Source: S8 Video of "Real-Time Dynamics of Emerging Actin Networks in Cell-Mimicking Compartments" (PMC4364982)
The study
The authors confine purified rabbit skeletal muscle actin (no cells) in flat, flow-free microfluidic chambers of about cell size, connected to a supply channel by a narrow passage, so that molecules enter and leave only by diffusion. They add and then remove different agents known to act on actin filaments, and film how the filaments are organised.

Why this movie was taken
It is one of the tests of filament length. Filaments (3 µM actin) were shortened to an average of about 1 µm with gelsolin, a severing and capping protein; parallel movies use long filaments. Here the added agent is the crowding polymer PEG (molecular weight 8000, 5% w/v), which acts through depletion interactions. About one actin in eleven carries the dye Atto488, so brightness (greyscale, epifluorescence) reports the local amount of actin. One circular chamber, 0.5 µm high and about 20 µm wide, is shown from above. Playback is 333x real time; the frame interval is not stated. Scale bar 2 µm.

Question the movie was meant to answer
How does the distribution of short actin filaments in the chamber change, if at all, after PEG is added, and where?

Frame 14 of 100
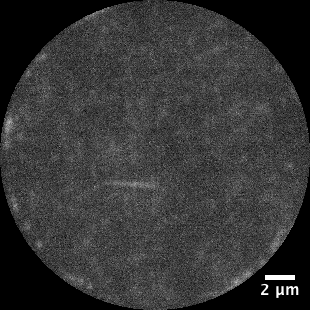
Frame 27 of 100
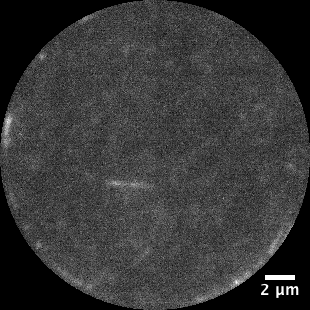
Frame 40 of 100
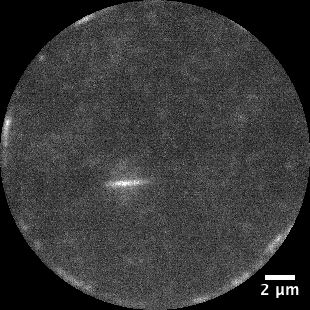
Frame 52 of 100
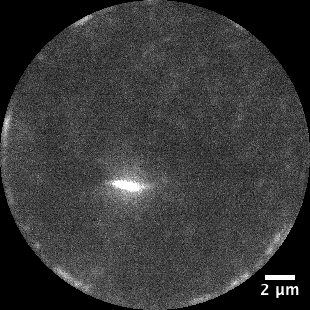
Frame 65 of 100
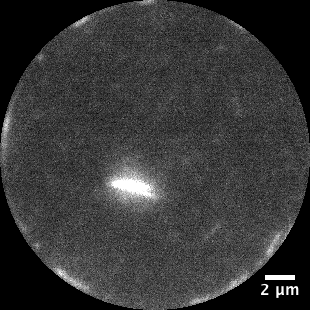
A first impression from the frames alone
A long-lived faint streak takes off abruptly: slow gain for about 35 frames, then rapid thickening within a few. Seen: the streak is present at frame 1, brightens only modestly through frame 37, is clearly brighter at 40, and has a saturated core by 43. Its full length stays near 3 µm. No large streak is seen merging with it in the sampled frames, and wall patches had already been building since about frames 6-14, so attraction was probably present well before take-off. Inference: lateral growth may need a critical thickness, with a newcomer held firmly only once it can touch several neighbours, giving a switch from thin rod to condensed bundle. The rival explanation is that PEG crossed a higher threshold for filament-filament contact than for wall contact at about frame 37.

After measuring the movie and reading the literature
Faint actin rod stalls, then thickens in bursts
In the single chamber filmed, one faint rod of short actin filaments stayed thin for about 36 frames after a crowding polymer was added, then abruptly gathered actin, stopped rocking and later burst again; what triggered it was not tested.

Short actin filaments were held in a flat chamber while PEG diffused in. One faint rod lay left of centre from frame 1. Does it truly take off, and does that reveal a critical thickness?

The take-off is real, in 1 of 1 bundle. The rod's signal crept until about frame 36, then rose about ten times faster for eight frames, tripling. The break precedes core clipping (frame 39) and is plain in flanks that are unclipped in the frames sampled up to 60: 0.18 then 4.03 units per frame. Dispersed actin and texture show no step. No incoming bundle is visible between frames 33 and 50, but frames are about 30 s apart.

Growth then slowed (frames 45-57) and burst again (57-67), more modestly in the flanks. The first gain centred on about 1.5 um, then broadened. The rod rocked until frame 40 and locked at 41. A dimmed copy of the locked rod on real background never rocked as much in 200 trials for frames 31-40; for frames 20-30 the evidence is weak. Afterwards the tilt drifted slowly.

The cause is untested. PEG was not imaged, and a thickness threshold needs several bundles in one chamber. A rising-PEG trigger leads without reaching even odds. Against it, 6 of 7 wall patches here do not speed up at frames 37-45. For it, with long filaments in S2, 11 of 12 sectors switch within frames 43-46, long after PEG's first effects. My estimate that a narrow neck delays PEG to 7-22 min assumes a neck length and height not given for this chamber.

A thickness switch does not predict a slow phase and second burst. On PEG removal (S11), wall patches and the smallest of three bundles go first, but the biggest collapses slightly before the middle one, so size alone does not rank stability. Unseen arrivals of small bundles remain possible. Abruptness is not special to PEG: the filamin cluster in S9 also appears suddenly.

The paper shows this chamber at 0, 20, 40 and 60 min (Fig 3b), averages 13 events into smooth curves (Fig 5e), and reports only node degree for clusters in Fig 4. Its EPS supplementary figures could not be opened. The passages read describe no stall, burst or locking. Thresholds for polymer bundling and separate formation and expansion phases with fascin are known. I call it a new case of a known kind: a sound observation on one bundle, undecided cause. Unsaturated data from several bundles with labelled PEG would decide.

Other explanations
A. Local critical thickness (first reader), about 30%. Untested: needs several bundles per chamber; only 1 here. For: about 10-fold rate rise while 6 of 7 wall patches do not speed up. In S11 the wall patches and the smallest of 3 bundles go first (patches mainly frames 17-24, small bundle between 21 and 22), the two larger at 30-33. Against: the rod slows about 5-fold after passing the supposed threshold; and in S11 the biggest bundle collapses slightly BEFORE the middle one (area 75 against 539 px at frame 32), so stability does not simply follow size. Small-first loss is also plain dissolution.
B. Arrivals of small bundles between frames about 30 s apart, about 25%. For: gain first confined to about 1.5 um, tilt jump at frames 40-41, two bursts, later right-end extension; the paper reports fusion of bundles. Against: no incoming streak in the 16 frames viewed between 33 and 50, and the rise takes about 8 frames, so more than one arrival is needed.
C. Rod settling or sticking to a surface, so that it holds newcomers or stays in focus, about 4%. For: locking. Against: the rise continues for frames after locking and begins about 3 frames before it.
D. Display, focus or splice artefact, about 3%. Against: unclipped flanks show the break, texture steady.
The first reader's rival in strict form (walls need less PEG) is weakened: wall patches should outlast bundles on PEG removal, but go before 2 of 3; patch size confounds this.

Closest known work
PMC4364982 (source, opened) is nearest: Fig 3b is this chamber, and a late bundling transition is described for long filaments with PEG. Left as new: the timed slope break, the slow phase and second burst, and the rocking that stops, in one short-filament cluster.
PMC2443286 (opened, passages) is the nearest other paper: polymer-induced actin bundling has a critical concentration (methylcellulose 0.2% w/v; cites PEG 6k from 2% w/w at 9.5 uM actin). Same: threshold. Differs: equilibrium and bulk, no growth curve of one bundle.
PMC9479110 (opened, passages): fascin bundling with separate formation and expansion phases, including adding filaments and merging. Differs: protein crosslinker, population fractions.
PMC8662701 (not opened, abstract opening only): crowding, bundle height and stiffness.
PMC11322001 (not opened, abstract opening only): tactoid-shaped bundles of peptide-DNA filaments.
Six searches found no closer paper; older depletion work outside the open collection could not be read.

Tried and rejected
Focus, exposure, splice: no step. Logistic and Gompertz: worse than breaks. Two-break fits of wall patches: too loose to date onsets, replaced by window slopes. Peak intensity after frame 40: clipped, dropped. Moment-based tilt before frame 25: noisy; ridge tilt tested against a dimmed-rod control, firm for frames 31-40, weak for 20-30. Earlier wording that the first burst filled only the middle of the rod, that tilt stayed fixed, and that the largest bundle survives longest in S11: withdrawn, the measurements do not support them. S11 frames were not turned into times, since figure labels do not fit an even interval.

